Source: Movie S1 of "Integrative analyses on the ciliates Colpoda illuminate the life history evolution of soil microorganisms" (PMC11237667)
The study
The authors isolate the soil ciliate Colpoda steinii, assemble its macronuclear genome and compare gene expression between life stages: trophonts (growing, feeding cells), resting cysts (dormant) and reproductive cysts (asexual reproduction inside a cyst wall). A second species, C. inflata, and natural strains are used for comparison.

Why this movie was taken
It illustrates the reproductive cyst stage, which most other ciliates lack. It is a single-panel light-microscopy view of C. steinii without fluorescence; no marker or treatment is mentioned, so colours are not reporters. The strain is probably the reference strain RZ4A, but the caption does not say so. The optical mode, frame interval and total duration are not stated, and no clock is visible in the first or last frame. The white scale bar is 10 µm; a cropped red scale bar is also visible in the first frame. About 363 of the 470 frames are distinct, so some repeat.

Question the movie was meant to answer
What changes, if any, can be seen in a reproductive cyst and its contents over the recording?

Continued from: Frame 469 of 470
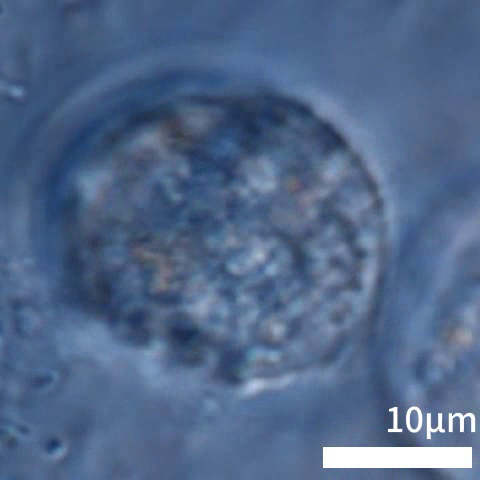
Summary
A *Colpoda* reproductive cyst lets a fed cell divide behind a temporary wall, with daughters rebuilding their swimming cortex before leaving. This movie shows the late part of that programme. The first frame looks like one granule-packed body about 25 µm across, but two daughters with a complete boundary between them are clear by frames 5–6, and again at 15–18 and from frame 34. The stage moves around frame 31; the cyst afterwards is probably, not certainly, the same one. The daughters tumble about changing axes, so their contact plane vanishes and returns at different angles (frames 52–117). From about 137 they also turn against each other: the upper daughter's inclusion repeatedly passes clockwise over the top (near frames 138, 195, 246, 309 and 345) while its sister stays nearly still for long stretches. Scalloped margins fit a ridged, ciliated cortex, and cilia are the probable motor, although none is clearly resolved. The outer line follows the notches, suggesting a thin, pliable wall. From frame 351 the turning daughter bulges out; by 381 it lies beside its sister, and by 469 a clear gap separates them. Real timing is unknown, and playback probably slows after frame 121, so early and late speeds cannot be compared.

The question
The movie answers it partly. The contents clearly change: two daughters turn, slip past each other and shift their inclusions while outside particles stay nearly still (best at frames 135–216), and they finally separate (351–469). Division itself is not shown. Both daughters are present by frame 5, no furrow is seen forming, and later two-cell views look just as round as frame 1, so cytokinesis had most likely finished before recording began. No nuclear event is identifiable. Emergence is likely but incomplete: no tear or opening is seen, a smooth outline still surrounds the departing daughter, and the other stays within a probable remaining wall. A third cell out of focus cannot be excluded.

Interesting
First, one daughter makes repeated clockwise turns against its sister well before leaving, and it is that daughter which emerges. The passes tend to come closer together toward release, if playback is even over that stretch. This suggests that cytokinesis and motility precede release. I am fairly confident of the slip, less so of its motor: most streaks on the cells lie along the motion and look like blur, so they are poor evidence of ciliary rows. High-speed imaging, tubulin staining and reversible ciliary inhibition could test whether beating drives the turning and helps open the wall.

Second, release is staggered: one daughter departs while its sister remains beside a widened gap (frame 469). This could reflect unequal readiness or simply which cell lies nearest the opening. In *C. cucullus* resting cysts the cell emerges inside a flexible inner membrane that it later bursts [PMC4070682], and the emerged daughter's smooth outline could be its counterpart. Confidence is moderate, from one cyst. Wall staining with optical sectioning across many cysts would show the opening and any such membrane.

Third, each daughter carries brownish inclusions, resolved at frame 261 as refractile grains; the remaining daughter probably has two. They could be undigested food, waste or crystalline stores inherited at division. Their presence is certain, their identity is not. Labelled bacteria fed before encystment, polarised light and Raman microscopy could distinguish these, and tracking would show whether they are expelled after emergence.

